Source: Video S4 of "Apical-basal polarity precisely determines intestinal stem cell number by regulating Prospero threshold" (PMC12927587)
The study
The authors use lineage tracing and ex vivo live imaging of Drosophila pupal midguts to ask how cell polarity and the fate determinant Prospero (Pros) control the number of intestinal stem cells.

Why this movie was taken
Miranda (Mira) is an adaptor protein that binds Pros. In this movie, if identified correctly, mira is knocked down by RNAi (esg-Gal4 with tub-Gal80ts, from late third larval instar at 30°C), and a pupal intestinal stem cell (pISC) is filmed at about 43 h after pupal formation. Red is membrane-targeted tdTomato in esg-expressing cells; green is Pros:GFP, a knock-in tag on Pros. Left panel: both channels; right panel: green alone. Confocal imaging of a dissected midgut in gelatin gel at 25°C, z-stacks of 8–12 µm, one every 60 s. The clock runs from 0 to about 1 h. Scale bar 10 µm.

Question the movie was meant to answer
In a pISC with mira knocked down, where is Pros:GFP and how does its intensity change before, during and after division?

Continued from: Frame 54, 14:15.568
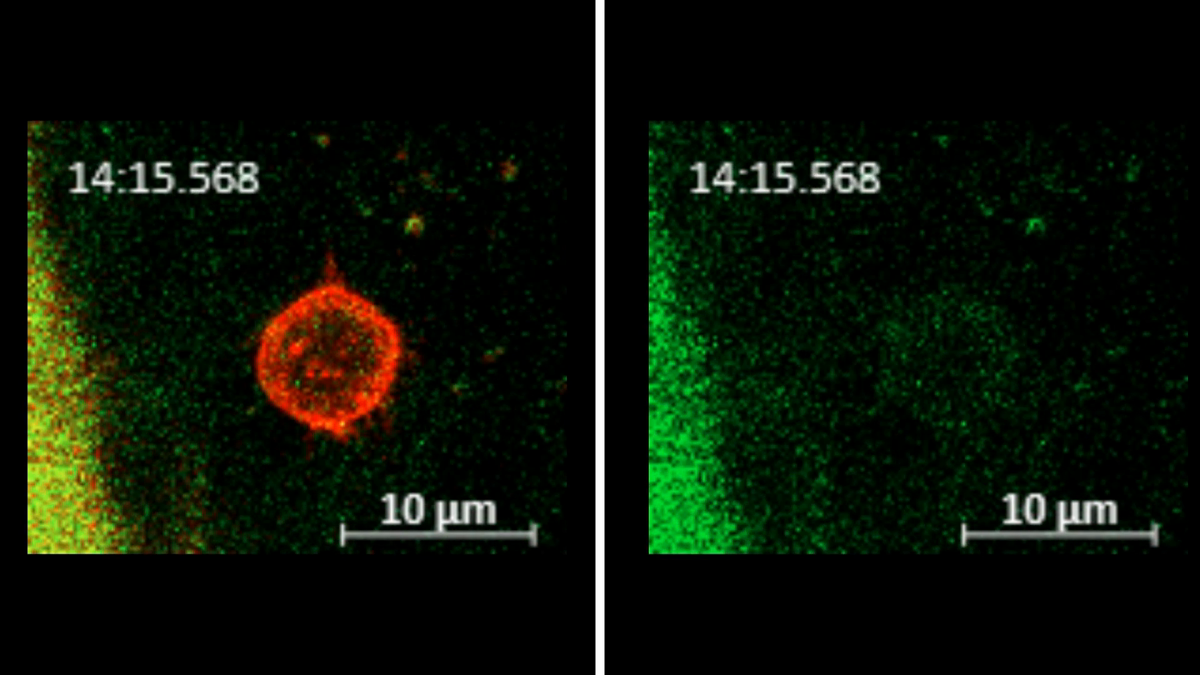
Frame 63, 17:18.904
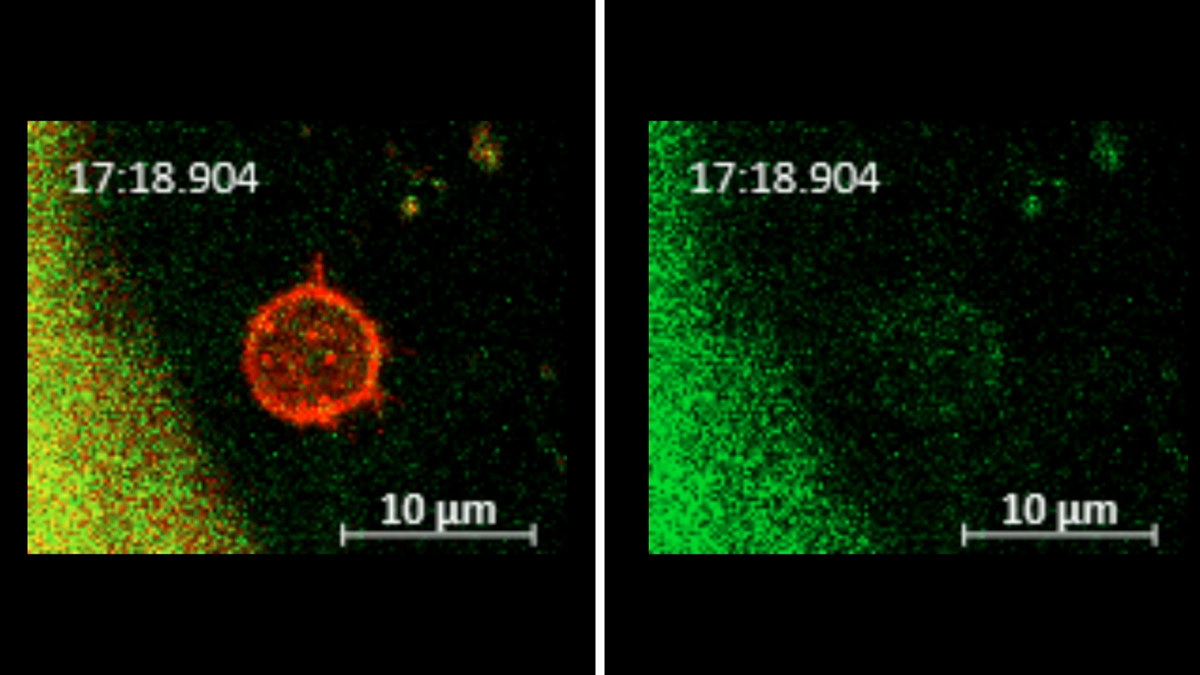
The pISC stays a single rounded cell about 7 µm across, with no furrow or sustained elongation, so three more minutes bring no visible step toward division. The long spike persists and short extensions are again clear at the opposite pole and flank. The fading noted at 14 min was therefore probably a change of focal plane rather than lasting withdrawal.

The tdTomato-labelled puncta have spread across the interior, including its middle, and no longer border a consistent clear zone. This weakens the earlier inference of a stable nucleus- or spindle-sized space; moving vesicles, or a section above or below such a structure, would explain the pattern.

Pros:GFP shows a slightly clearer rim near 16 min, then a more diffuse haze, without any lasting rise. Through these minutes the signal stays at least twice as strong on the side away from the tissue as on the side facing it. The membrane marker shows no matching difference, so bleed-through cannot produce the bias, although part of the rim itself may be leaked membrane signal. Most Pros is still dispersed, with no nuclear focus and nothing as sharp as a basal crescent.

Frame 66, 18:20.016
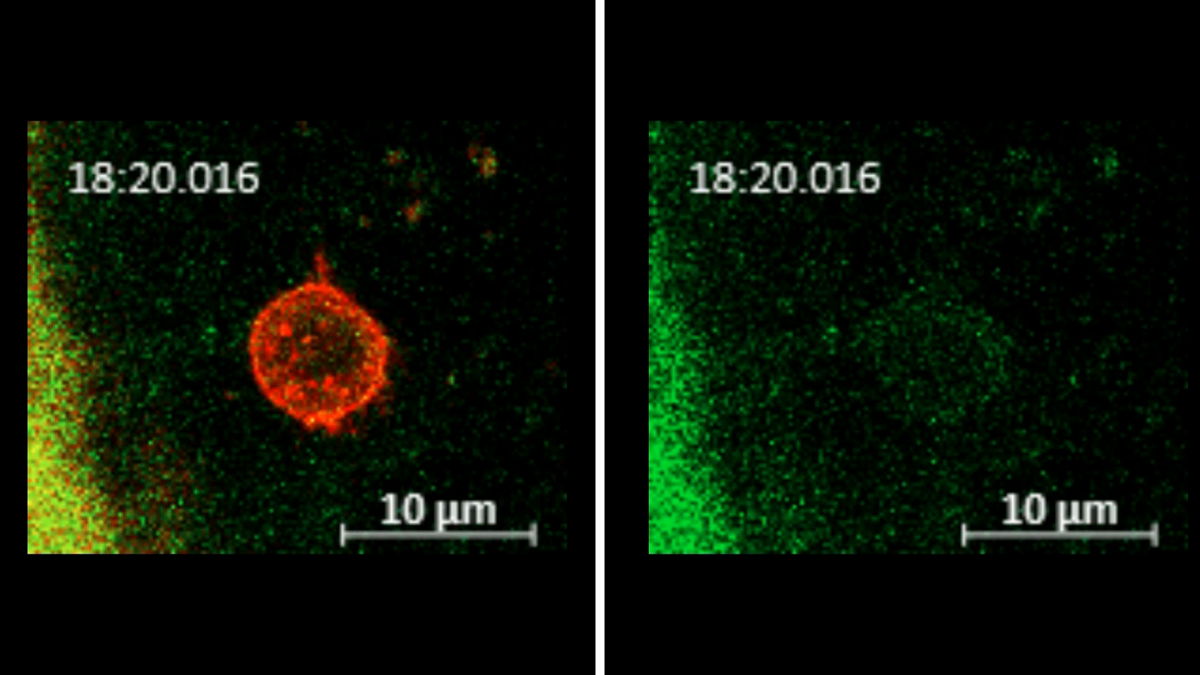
The pISC is still a single rounded cell, about 7 µm across, with no furrow or elongation. Its cortex is slightly flattened between the long spike and the flank, but this is one-sided and no larger than earlier fluctuations. The spike and the opposite tufts persist.

A clearer zone about 3–4 µm wide has reappeared off-centre, while the tdTomato-labelled puncta gather on the side facing the neighbouring tissue and near the tufted pole. Its return in a similar arrangement to that at 14 min suggests that the scattered puncta a minute ago came from a section above or below it, so my last note probably discounted a lasting vesicle-excluding structure too readily. Without a DNA or spindle marker, it could be either an interphase nucleus or a spindle region.

Pros:GFP remains a faint haze, again about twice as strong near the cortex away from the tissue as near the cortex facing it. It is not concentrated in the clear zone, so if that zone is a nucleus, it holds little detectable Pros.

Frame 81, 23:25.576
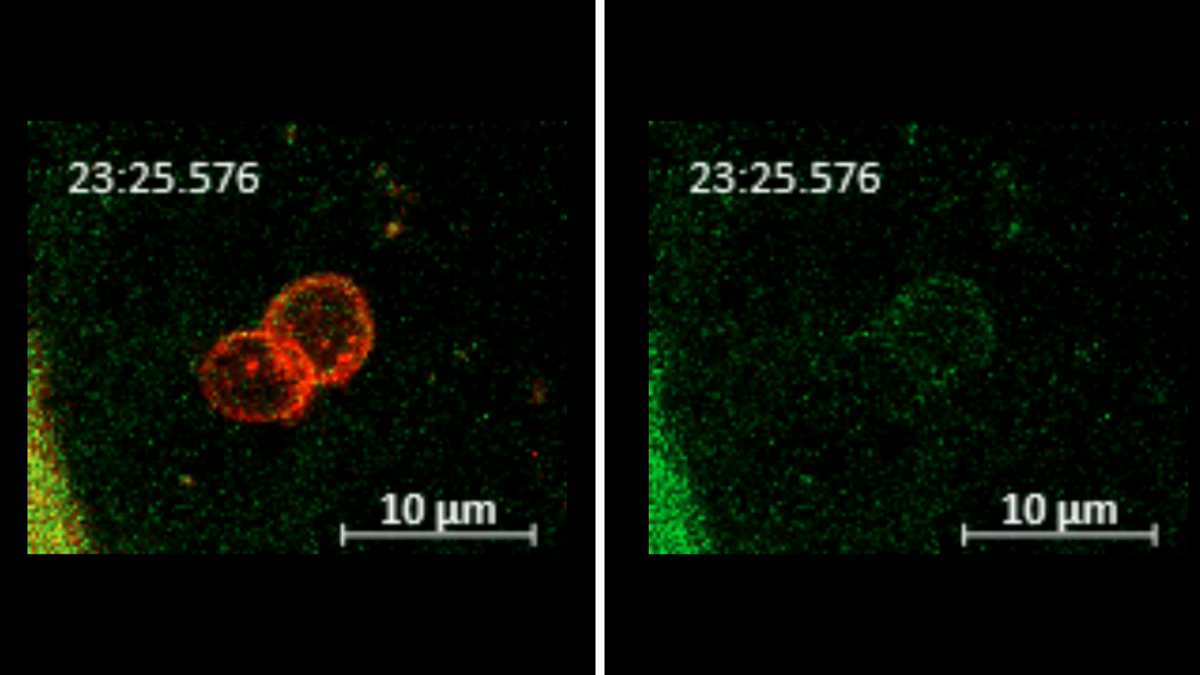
The pISC has divided, which shows that at least the end of its long rounded phase was mitosis. Still round at 19 min, it bulged toward the neighbouring tissue by 20 min and was two lobes with a deep cleft, about 10 µm long together, by 21 min. Anaphase elongation and furrowing therefore took only about two minutes, as expected of a contractile actomyosin ring. The clear zone at 18 min was thus more likely a spindle region than an interphase nucleus.

The daughters, each about 5–6 µm across, stay pressed together and their pair axis turns slightly. Similar sizes suggest a roughly equal split, though abscission cannot be judged. The old spike and tufts ended up near the cleft, and the spike has now gone.

Pros is already unequal as the cell cleaves. From 21 to 23 min the membrane-poor interior of the daughter farther from the tissue holds clear Pros:GFP above background, whereas its sister's interior is almost at background. Membrane bleed-through cannot explain a difference in the interior, although it may contribute to the faint rim around the farther daughter. The richer daughter forms on the side where the mother's Pros was slightly stronger, so a shallow bias before division probably became unequal inheritance. Different depths remain a lesser possibility. Neither daughter shows nuclear Pros yet.

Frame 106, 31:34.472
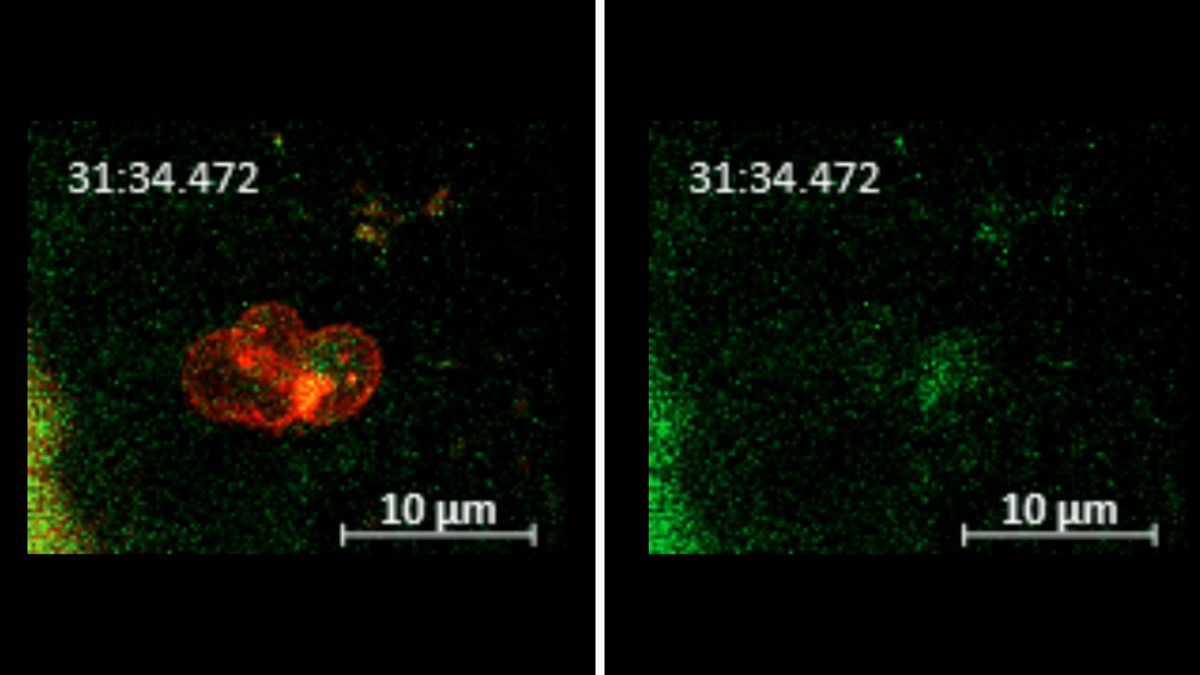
The daughters are leaving mitosis, and Pros is probably entering the nucleus of one of them. In the daughter farther from the neighbouring tissue, the faint Pros:GFP rim gives way to a diffuse haze by 26 min, then to a compact patch from 27–28 min that is brightest around 30–31 min, at roughly twice the earlier local level. Pros summed over both daughters rises only slightly, so the patch is mostly dispersed Pros gathering in one place, as on import into a re-forming nucleus. The patch partly overlaps the tdTomato-rich membrane at the contact, so bleed-through may contribute, but it extends into membrane-poor interior. The sister shows only haze, continuing the inequality seen at cleavage.

The cortices are also unsettled: the daughter nearer the tissue pushes out rounded lobes at 24 and 26 min that vanish within a minute or two, probably blebs driven by actomyosin contraction. The farther daughter broadens at 25–26 min and its outline then indents, so that a third lobe stands out between the daughters from 27 min. Its interior at first runs into the farther daughter, so it is more likely a large bleb or lobe of that cell than a third cell. The membrane patch at the contact, prominent from 26 min, is probably folded membrane or vesicles gathered near the cytokinetic site.

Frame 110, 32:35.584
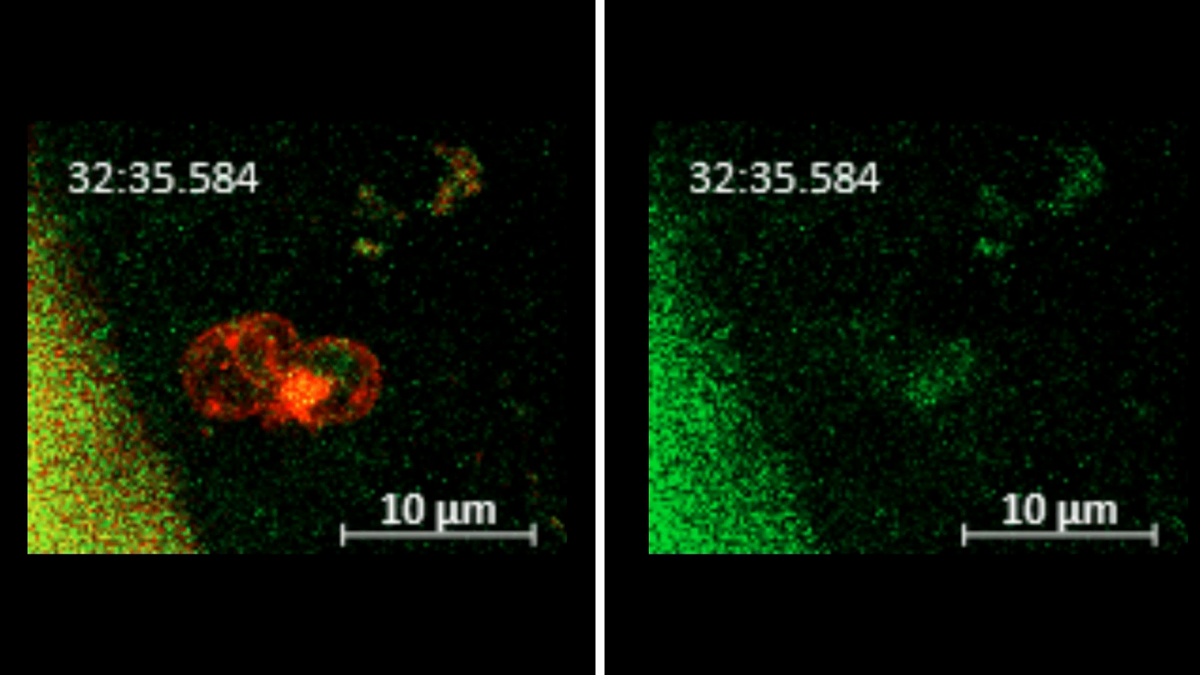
The daughters remain pressed together, and Pros stays concentrated in the one farther from the neighbouring tissue. The compact Pros:GFP patch persists at similar or slightly lower brightness, so it has not visibly built up over this minute. Its lower part now overlaps the enlarged tdTomato-rich mass at the contact, where bleed-through is possible. Its upper part lies in a membrane-poor space that is now better defined, as expected if Pros is entering a re-forming nucleus. The sister shows only faint haze, so the difference already present at cleavage persists.

The third lobe has shifted toward the daughter nearer the tissue, and its curved outline continues across that daughter's interior. It therefore probably lies partly above or below that cell, as a lobe of the farther daughter would if it overlapped its sister; lasting since 27 min, it is less like the earlier short-lived blebs. The larger membrane mass could reflect vesicles or folded membrane collecting near the cytokinetic site, but a different focal level could also enlarge it.

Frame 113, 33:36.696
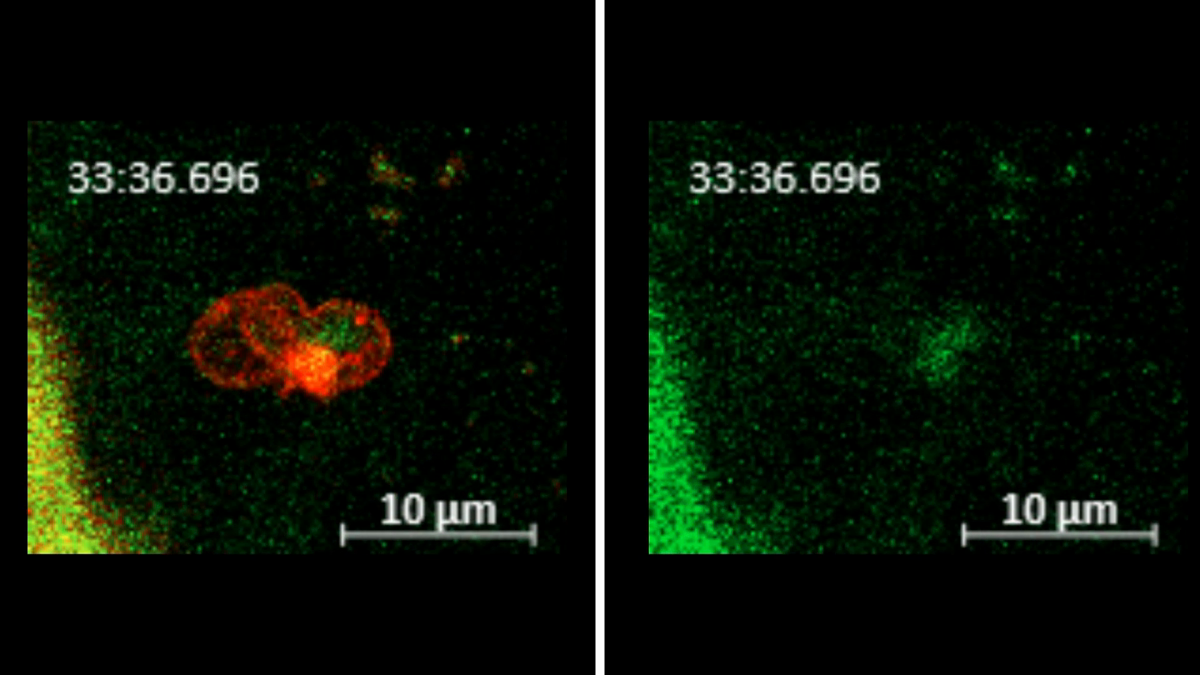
Pros appears to be settling into the re-forming nucleus of the daughter farther from the neighbouring tissue. Its Pros:GFP patch is slightly brighter, and its upper part now stands out clearly in the membrane-poor space beside the contact. Bleed-through from the tdTomato-rich mass cannot easily explain that part, and the neighbouring tissue has receded, so stray light cannot either. One minute's gain only returns the patch to its brightness at 30 min, so it is not evidence of a continuing rise. The sister shows no comparable patch, so the Pros difference persists despite mira knockdown. Because the daughters' interiors already differed at cleavage, unequal inheritance is now more likely than earlier nuclear entry in one daughter or different depths.

The third lobe now bulges less separately and overlaps the daughter nearer the tissue, with its curved outline still visible inside that cell. It may be a lobe of the farther daughter lying over its sister, but the movie cannot settle which cell owns it. The membrane mass stays at the contact, so it is a lasting accumulation, probably folded membrane or vesicles near the cytokinetic site.

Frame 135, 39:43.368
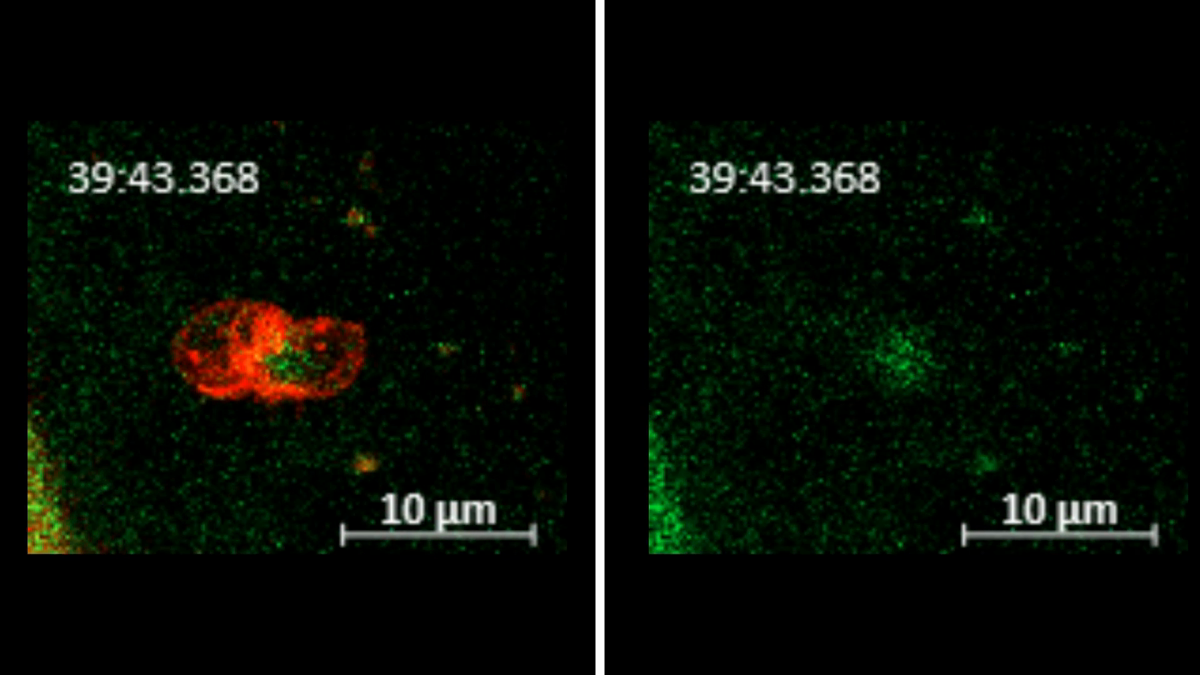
The daughter farther from the neighbouring tissue keeps its Pros in a compact, probably nuclear pool. Its Pros:GFP patch holds its brightness within about a fifth while it partly overlaps the membrane mass around 35–37 min, then stands out again as a rounder spot about 3 µm wide, mostly in membrane-poor interior beside the contact. The tdTomato-rich mass has meanwhile spread from a compact clump into a band along the contact. Pros:GFP did not follow that change in shape, which further weakens bleed-through as its main source. Pros shows no sustained rise, so the nucleus appears to retain it rather than visibly build it up. The sister still has no comparable patch, as expected if it received less Pros at cleavage. Because mira is knocked down, that inequality suggests incomplete knockdown or a Mira-independent route.

The third lobe narrows to a small bud at 37 min, flattens and disappears by 39 min. It was therefore more likely a transient protrusion or slow bleb than a lasting overlap of cell body, although the pair's slight turning could also hide it. The spreading membrane band could reflect the daughters remodelling their new contact.

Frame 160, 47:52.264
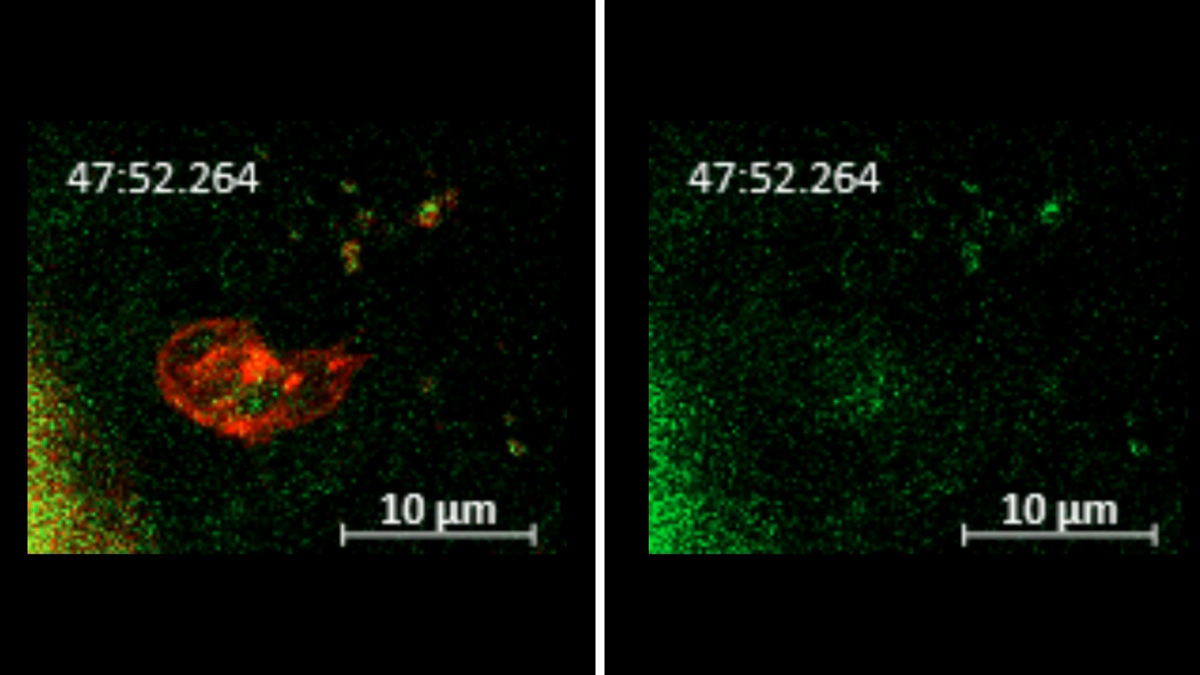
The daughter farther from the neighbouring tissue keeps Pros in a probable nucleus while its sister still shows no comparable pool. At 44–45 min, tdTomato-labelled membranes frame the Pros:GFP patch as a rounded, nucleus-sized compartment about 3–4 µm across. The sister has a similar membrane-poor space at that time, yet contains only a slight haze. If that space is its nucleus, differing depth becomes a weaker explanation, and the daughters probably differ in Pros despite mira knockdown. Pros:GFP summed over both cells stays close to the mother's level, which fits unequal sharing of existing Pros better than new synthesis in one daughter, although turnover could hide some synthesis.

Pros does not build up: its patch fluctuates, then is dimmer and nearer the contact at 47 min. The pair's outlines also change then, so turning or a new optical section could explain this as well as Pros loss, and it is harder to assign the patch to one daughter.

From about 42 min, the Pros-containing daughter extends a pointed tip away from its sister, and by 47 min its body tapers toward it. The cell is probably regaining protrusions and spreading after mitotic rounding.

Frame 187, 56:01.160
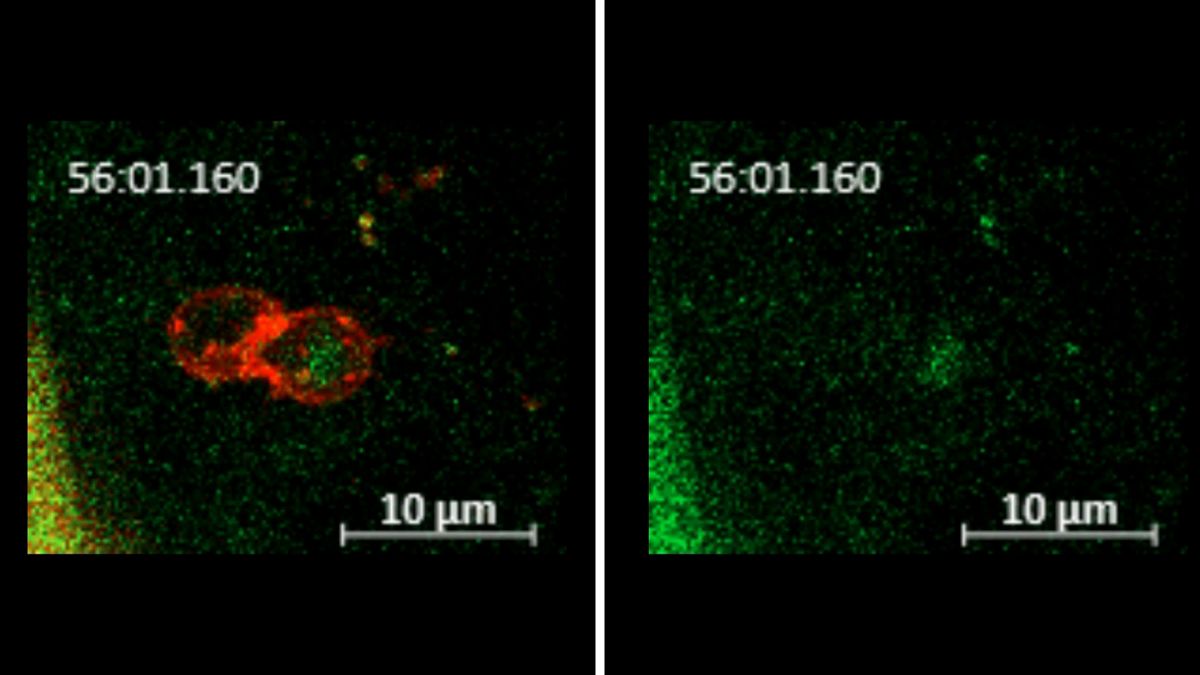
The daughter farther from the neighbouring tissue still holds Pros in a compact, probably nuclear pool, about 35 minutes after cleavage. Its Pros:GFP patch is clear again from 49 to 52 min, fades at 54 min and returns by 56 min inside that daughter's outline. The dimming at 47 min was therefore probably turning or focus rather than Pros loss, and there is still no sustained rise.

The sister shows a little haze around 53 min but no lasting patch. Both daughters now lie side by side with similarly open interiors, so overlap can no longer easily explain the difference: the farther daughter's nuclear region stands many times higher above background than its sister's interior. Pros probably remains unequal despite mira knockdown, through a Mira-independent route or residual Mira acting at division; different retention could have widened the gap.

The Pros-containing daughter rounds up by about 51 min, and its tip thins to a fine process, then a short stub. My last note's spreading was thus transient. The tdTomato-rich band shortens into a compact contact as the pair turns or the daughters remodel their junction, but they remain attached.

